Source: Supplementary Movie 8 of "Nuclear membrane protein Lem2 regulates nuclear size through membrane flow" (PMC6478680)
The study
The authors ask whether inner nuclear membrane proteins, among them the LEM-domain protein Lem2, play a part in setting nuclear size in Schizosaccharomyces pombe. They delete or add genes and disturb membrane synthesis or nucleocytoplasmic transport, then image the nuclei of living cells.

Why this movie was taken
It is the untreated control for lem2∆ cells (lem2 gene deleted). Only the solvent, ethanol, was added, 2 min before the first frame. Companion movies show lem2∆ cells given cerulenin, a fatty acid synthetase inhibitor, and wild type cells with and without the drug. Single panel, grayscale: Cut11-GFP, a nuclear envelope marker, shown as a maximum intensity projection of a z-stack. No brightfield channel is shown. Cells grow at 32 °C; the methods describe timelapse imaging in a microfluidic chamber 3.5 µm high. One frame every 5 min, 0 to 150 min (31 frames). Scale bar 10 µm.

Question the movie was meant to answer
What do the shape, size and Cut11-GFP signal of the nuclear envelope do over time in growing lem2∆ cells without the drug?

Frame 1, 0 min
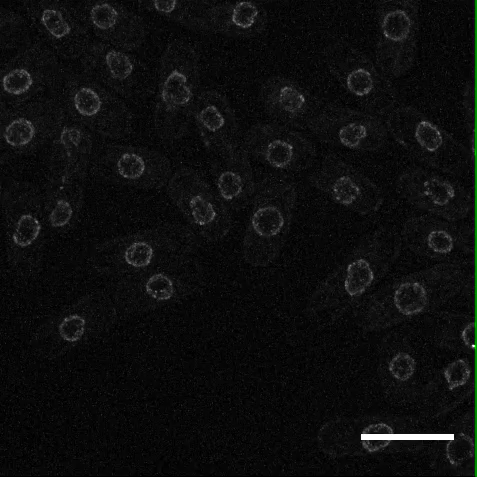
These are fission yeast cells, each with a nucleus bounded by a double membrane continuous with the endoplasmic reticulum. Cut11 is a transmembrane protein of nuclear pore complexes that also helps anchor spindle pole bodies in mitosis, so Cut11-GFP outlines the envelope. From other work, the nucleus enlarges with the cell, keeping a nearly constant share of its volume, and mitosis is closed: the envelope stretches around the spindle and opens only locally, where pores in the bridge between daughters are dismantled (PMC8967992). That demands extra membrane. Lem2, missing here, sits at the inner nuclear membrane, tethers chromatin and helps maintain the envelope. This ethanol control asks how the envelope behaves without Lem2 while lipid synthesis is undisturbed.

At the start most cells appear to be in interphase, with a single closed, round to oval envelope about 2.5 to 3.5 µm across. Pores give the rims their grainy texture. A few nuclei are indented or lobed, so shape is already uneven, although one time point cannot attribute this to losing Lem2. Two small, dim nuclei lie roughly 8 µm apart with Cut11 specks strung between them, probably daughters in late anaphase or just separated, with remnants of their envelope bridge. One daughter looks smaller and distorted, possibly an unequal division or a tilted view.

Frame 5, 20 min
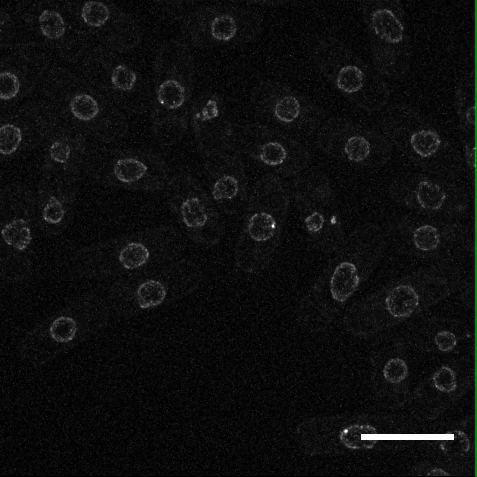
Two interphase nuclei abruptly lose volume while most neighbours keep theirs, so without Lem2 some envelopes seem unable to hold their size even with lipid synthesis undisturbed. One, about 2.9 µm across, sheds Cut11-bearing fragments by 5 min and persists as a 1.9 µm ring with a bright body roughly 2 µm away; another collapses by 10 min into a small clump with a satellite. A rupture that leaks nucleoplasm, or excess envelope flowing into the ER or budding off, could explain this. A failed division or cell death remains possible. A third nucleus buckles at 5 min but rounds up by 10 min, so distortion can be reversible.

Closed mitosis works alongside these failures. A nucleus cut by the field edge carries bright Cut11 foci until 10 min, elongates by 15 min and leaves a small closed daughter with a nearby speck at 20 min. Single bright foci on three other nuclei at 20 min may be spindle pole bodies entering mitosis; one frame cannot confirm it. The earlier daughters draw together from about 8 to 6.5 µm without specks between them, supporting recent division. One of them fades to a faint, rimless patch at 10 to 15 min and regains a rim by 20 min, so its envelope was still settling or it lay poorly in focus.

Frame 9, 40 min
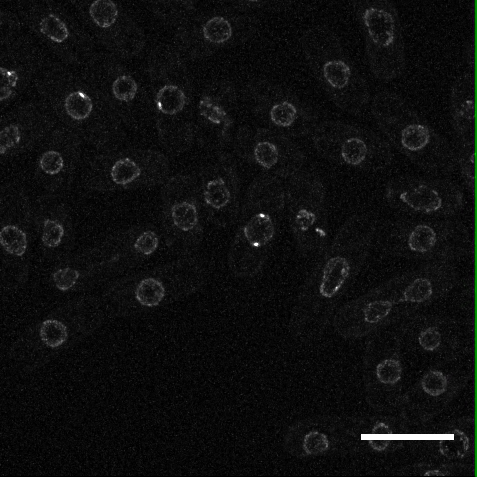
Closed mitosis is proceeding without Lem2. Three nuclei divide: Cut11 gathers at the spindle pole bodies and the envelope lengthens into a dumbbell; two have separated into closed daughters by 40 min and the third is still bridged. The fastest goes from a single focus at 25 min to joined lobes at 30 min and bridged daughters at 35 min, reaching about 9.5 µm apart by 40 min. Its roughly 3.2 µm nucleus yields two of about 2.5 µm, which conserves volume but spreads the envelope over about a quarter more area, and the rims are dimmer, as expected if Cut11 is shared over more membrane. Spindle elongation probably drives this stretch.

Another nucleus keeps bright foci for 20 min; they split by 30 min and reach opposite sides by 40 min without division. In the companion wild type control such foci last only 5 to 15 min before the envelope elongates, so this is probably a mitotic delay. Of the three foci at 20 min, two thus marked mitosis; the third vanished by 25 min, though that nucleus has a brighter one at 40 min.

The two collapsed nuclei remain small and irregular without recovering. A few other large envelopes become elongated or pointed, so shape defects coexist with successful division.

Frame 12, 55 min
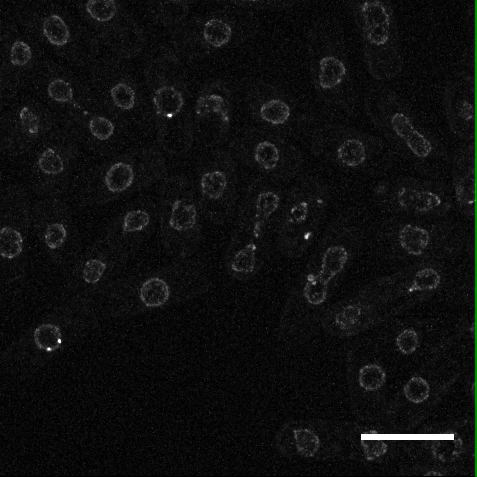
The delayed mitosis now completes, so prolonged spindle pole body signal did not prevent closed division without Lem2. At 45 min the envelope bulges out at one pole around its Cut11 focus; it lengthens by 50 min and leaves two pear-shaped daughters joined by Cut11-bearing remnants at 55 min. Spindle force probably drew out that local bulge.

A large, elongated nucleus follows a rougher route: its foci sit toward one end at 45 min and face each other across the short axis at 50 min, where the envelope turns angular with Cut11 clumps outside. By 55 min it is an unequal dumbbell with blebs at its neck. The spindle probably pushed crosswise before realigning; surplus membrane may have folded out.

Two other nuclei go from foci to elongation or separation normally, and another gains two foci at 55 min. One earlier daughter has a blurred, granular envelope, while its sister keeps a pointed tail. The collapsed nuclei still have not recovered.

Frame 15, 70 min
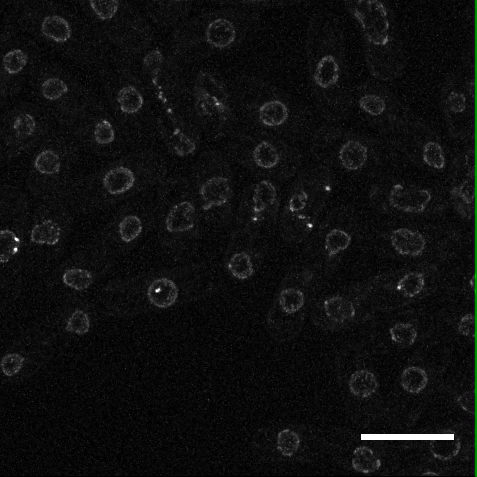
Lem2-less cells keep completing closed mitosis, now in four nuclei. The unequal dumbbell pulls apart by 60 min along a string of Cut11 remnants. By 70 min both daughters are closed and similar in size, about 2.6 µm, one with a tapering tail, so its rough division did not end in lasting asymmetry. Two nuclei that carried foci at 55 min elongate and separate by 70 min; one pair, about 10 µm apart, still has Cut11 beads between the daughters, probably bridge remnants left as the spindle midzone is dismantled. Two further nuclei gain bright foci at 70 min and are probably entering mitosis.

Interphase shape remains unstable. A crumpled nucleus rounds into a closed ring, whereas a large elongated one bends into a U with a sparse Cut11 rim on its concave side, suggesting a fold, pore-poor membrane or a breach. The shrunken ring beside bright bodies stays small, with two persistent Cut11 dots nearby, perhaps shed membrane or detached spindle pole bodies.

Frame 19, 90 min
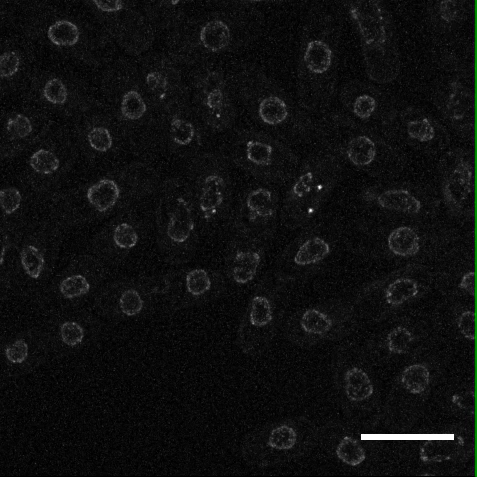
Both nuclei with bright Cut11 foci at 70 min divide, so closed mitosis still runs at a brisk pace without Lem2. In the fully visible one, the foci take opposite sides by 75 min, the envelope is a dumbbell without bright foci by 80 min, and by 85 min two closed daughters are joined by a few Cut11 specks, gone at 90 min when they lie about 7.5 µm apart. A roughly 3.3 µm mother yielding two daughters of 2.6 to 2.8 µm nearly conserves volume but needs about a quarter more envelope, probably supplied from the ER. The other, cut by the field edge, is a focus-free rod at 80 min and two rim fragments at 85 min. The earlier pair linked by beads loses them by 80 min and drifts back to about 6 µm, consistent with spindle disassembly.

The U-shaped nucleus regains a closed, elongated outline, favouring a reversible fold or resealed breach. Another deforms instead: it grows a lobe by 85 min without bright foci, then a ragged, sparse rim there. One daughter of the delayed mitosis, closed at 75 to 85 min, is ragged and open on one side at 90 min. Of the collapsed nuclei, the one with two persistent dots stays crumpled; the other re-forms a small ring by 85 min beside a single bright dot.

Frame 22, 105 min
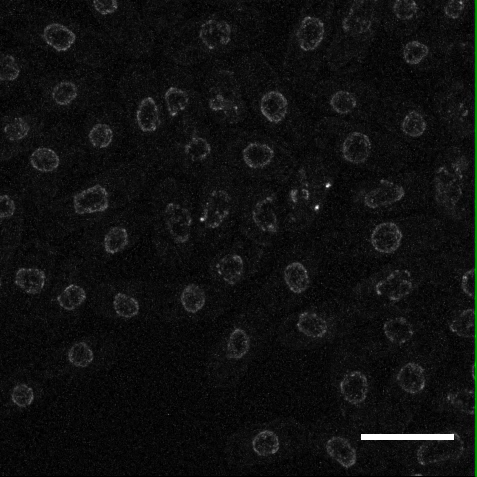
Without Lem2, the envelopes of growing interphase nuclei keep remodelling, and most distortions reverse. No fully visible nucleus forms a dumbbell or divides, probably a lull after the cluster of recent mitoses. One interphase nucleus has grown steadily from about 2.8 µm at 40 min to 3.2 µm at 105 min, so its envelope still expands at a regulated pace. An angular nucleus changes faster, rounding within 15 min to a smooth oval of about 3.2 by 2.7 µm, so unfolding or reorientation probably adds to growth. A crumpled one with a tail becomes a larger closed envelope. Another sharpens into a corner at 100 min, then is smooth by 105 min. Such recovery suggests that membrane and nuclear contents are still being balanced.

Others do not settle. The lobed nucleus closes into a long, creased outline at 95 min, then becomes patchy by 105 min. The ragged daughter of the delayed mitosis gains a flat, Cut11-rich edge at 95 min, closes at 100 min, then stretches with a sparse rim. A neighbour's peripheral Cut11 condenses into one bright body beside a patchy envelope, perhaps shed membrane or a displaced spindle pole body. The daughter that once kept a pointed tail now grows a side lobe with gaps in its rim. The shrunken nucleus, a small ring at 95 min, looks broken into clumps at 105 min; its two dots persist.

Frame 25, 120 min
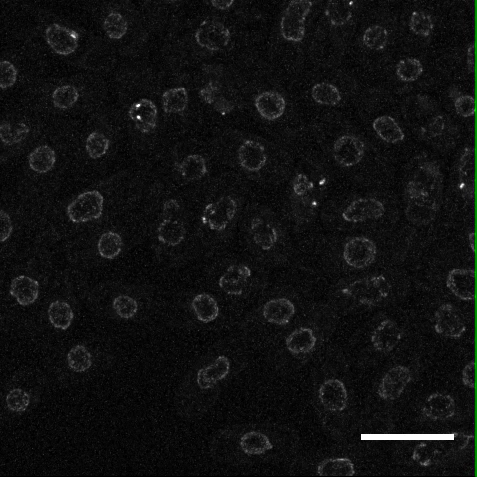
Mitosis resumes after the lull in these Lem2-less cells. One nucleus gathers Cut11 at a paired focus by 110 min, carries foci on opposite sides by 115 min and has a long, indented envelope without bright foci at 120 min, probably early anaphase. Another gains two foci at 120 min and a third a single focus, likely spindle pole bodies at mitotic entry. A fourth nucleus also becomes peanut-shaped at 120 min, but without foci beforehand, so interphase buckling is as plausible as division.

Envelope failure remains confined to a subset. The once-tailed daughter stretches further and its rim breaks into patches. The lobed nucleus is creased across its middle at 110 to 115 min and, without bright foci, separates by 120 min into a roughly 2.7 µm ring and a smaller lobe, perhaps a herniation. The flat-edged daughter closes at 110 min, then splits into a patchy double outline by 120 min. The patchy nucleus with the bright body closes at 115 min, then folds again. The shrunken nucleus re-forms a small ring by 110 min beside its two dots, so even badly collapsed envelopes keep re-closing. Many neighbours stay smooth and keep their size.

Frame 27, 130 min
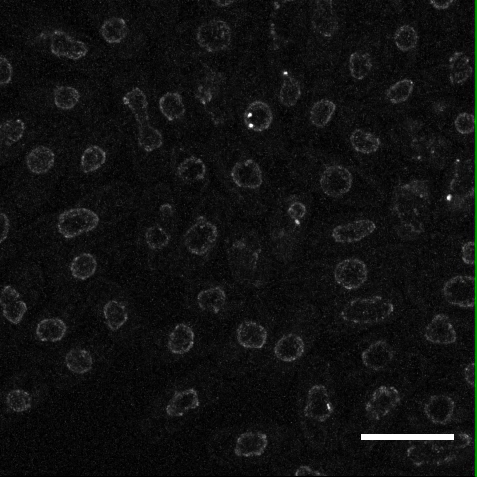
Spindle-driven closed mitosis advances again without Lem2. The nucleus with two foci at 120 min sends them to opposite poles by 125 min, one drawing out a local protrusion, and by 130 min it is a dumbbell with lobes about 4.5 µm apart. The one with a single focus shows two at 125 min and elongates by 130 min. The early anaphase nucleus leaves a daughter and a trail of Cut11 beads by 125 min, confirming division. Two more nuclei gain foci or a short bright bar, probably entering mitosis. The fourth, peanut-shaped nucleus stays undivided, favouring interphase buckling.

Envelope stability diverges. The stretched, patchy daughter regains a nearly continuous outline but is about 5.5 µm long; the patchy nucleus that carried the bright body also closes. The daughter with the double outline breaks up and is only faint patches by 130 min, perhaps rupture or loss of Cut11 into the ER. The herniated lobe briefly rejoins its ring at 125 min, then the two lie apart at 130 min, suggesting fragmentation or a neck too sparse in Cut11 to see. The shrunken nucleus rounds to about 1.9 µm with one visible dot; the other may have merged, dispersed or be hidden.

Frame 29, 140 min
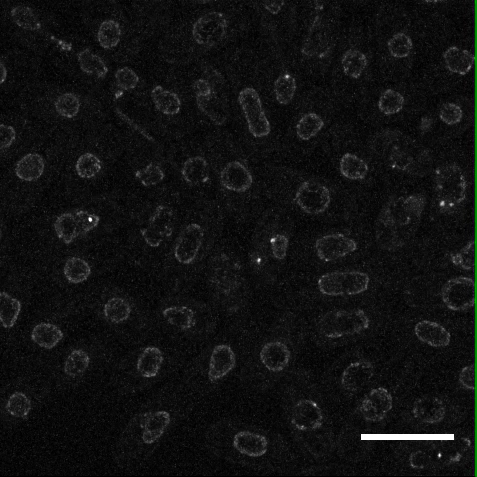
Lem2-less cells carry more nuclei through closed mitosis, and the envelope keeps pace with the spindle. The dumbbell parts by 135 min; at 140 min its daughters lie about 10.5 µm apart with a thin Cut11 thread between them, probably bridge membrane around the spindle midzone. The nucleus elongating at 130 min is a dumbbell at 135 min and two daughters by 140 min, with Cut11 clumps between. Two others lose their bright foci and stretch into rods about 5.3 and 6 µm long, one showing its first clear focus only at 135 min, so early anaphase comes quickly. The nucleus with the bright bar rounds up undivided as the bar dims to weaker patches on its rim, so its mitotic stage is unclear, while a large elongated nucleus elsewhere turns lobed around a new focus.

Damaged envelopes vary. The 5.5 µm long daughter loses its rim at one end again and the faint one stays diffuse. The herniated lobe and ring now appear as one irregular outline, so they may have stayed connected. The shrunken nucleus shows two dots again, so neither was lost at 130 min.

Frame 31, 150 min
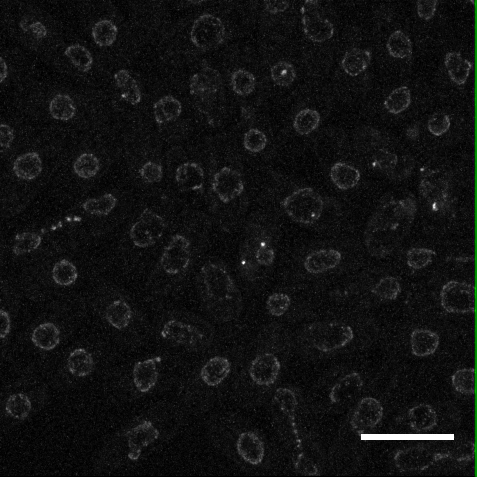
Without Lem2, closed mitosis still runs to the end of the movie. Both rod-shaped anaphase nuclei are daughter pairs by 145 min; one pair moves from about 8 to 12 µm apart by 150 min, while the other draws back slightly. The lobed nucleus with the bright focus is a dumbbell at 145 min and two daughters about 9 µm apart at 150 min, joined by Cut11 beads. The nucleus whose bright bar dimmed at 140 min also becomes a dumbbell and divides, leaving a beaded bridge, so the bar did mark mitotic entry and Cut11 left the poles as anaphase approached. The thread and clumps of the earlier pairs vanish by 145 min, as expected if bridges are short-lived.

Damaged envelopes stay unstable: the faint nucleus regains a large, elongated, patchy outline, the herniated one is a small ring beside a separate blob at 145 min and one enlarged, gapped outline at 150 min, and another loses its rim beside a bright body. The shrunken ring persists at about 1.9 µm with two dots. Over 150 min, most nuclei thus keep or recover a closed envelope and divide, while a minority fail. In the companion untreated wild type movie nuclei stay round through repeated divisions and none collapses, so losing Lem2 probably underlies the instability.

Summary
The fission yeast nuclear envelope must grow with the cell and, because mitosis is closed, stretch and divide while opening only locally in the bridge. Its membrane is continuous with the ER, probably its supply here. In these Lem2-less cells most nuclei do both. At 0 min most are closed ovals of about 2.5 to 3.5 µm. Divisions run throughout, one at the field edge by 20 min, then clustering around 25 to 40, 45 to 90 and 115 to 150 min: Cut11 concentrates at presumed spindle pole bodies, the envelope becomes a dumbbell, and closed daughters separate, often within 15 to 20 min of clear foci, leaving short-lived Cut11 beads between them. Interphase envelopes also buckle, lobe and fold, and many round up again within 5 to 15 min. A minority fail. Two nuclei collapse by 10 min; one persists as a small, unstable ring of about 1.9 µm to 150 min, and the other re-forms a small ring at 85 to 115 min before blurring again. From about 40 min other nuclei develop patchy or granular outlines, and from about 90 min several, including daughters of earlier divisions, repeatedly lose and regain their rims.

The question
The movie answers most of this. Most untreated lem2∆ nuclei keep a closed envelope, enlarge slowly in interphase (one from 2.8 to 3.3 µm between 40 and 115 min) and divide into daughters of about 2.5 to 2.8 µm (40, 70, 90 and 150 min), roughly conserving volume. Shape is irregular but often recovers. Size diverges: by 150 min a 1.9 µm nucleus coexists with intact ones of about 3.5 to 4 µm and with elongated, patchy outlines. Cut11-GFP peaks at mitotic foci, dims on stretched rims and breaks into patches on failing envelopes (55, 90, 130, 150 min). The companion untreated wild type movie supports a role for Lem2: its nuclei are rounder (median short-to-long axis ratio about 0.92, against 0.83 here), fewer than 1% of outlines fall below 2.2 µm, against about 14% here (including fragments), and none collapses. That field is less crowded, and one movie per genotype is a small sample. Without clear cell outlines, nuclear-to-cell volume ratio cannot be measured, and projections distort volume.

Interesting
1. The shrunken nucleus keeps bright Cut11 dots apart from its ring, two of them at 90 and 150 min, and the other collapsed nucleus has one (85 to 115 min). In wild type, spindle pole foci stay bright for only 5 to 15 min, so dots lasting over an hour suggest shed membrane, or detached spindle pole bodies, which would block division. Confidence is low; imaging Sad1 with a centromere marker would distinguish them.

2. Failing envelopes lose and regain a continuous rim, seen in several different nuclei (90 to 150 min). This could reflect rupture and resealing, or uncontrolled membrane exchange with the ER, with Cut11 redistribution or tilt as alternatives. In other work a nuclear GFP reporter stayed nuclear in lem2∆ cells and leaked badly only when Lnp1 was also lost, a pair thought to maintain the boundary between envelope and ER (PMC7264229); that leans toward membrane exchange. The instability is clear, its cause is not. A nuclear-import reporter in this movie's conditions would reveal leakage, an ER marker membrane flow, and an ESCRT-III mutant the need for resealing.

3. Some mitotic envelopes bulge locally at one pole (45 and 125 min), which is not apparent in the wild type divisions. Spindle force may be acting on slack or weakly tethered membrane. Confidence is moderate that the bulge is spindle-driven, low to moderate that Lem2 loss matters. Image tubulin in wild type and lem2∆, and depolymerise microtubules.

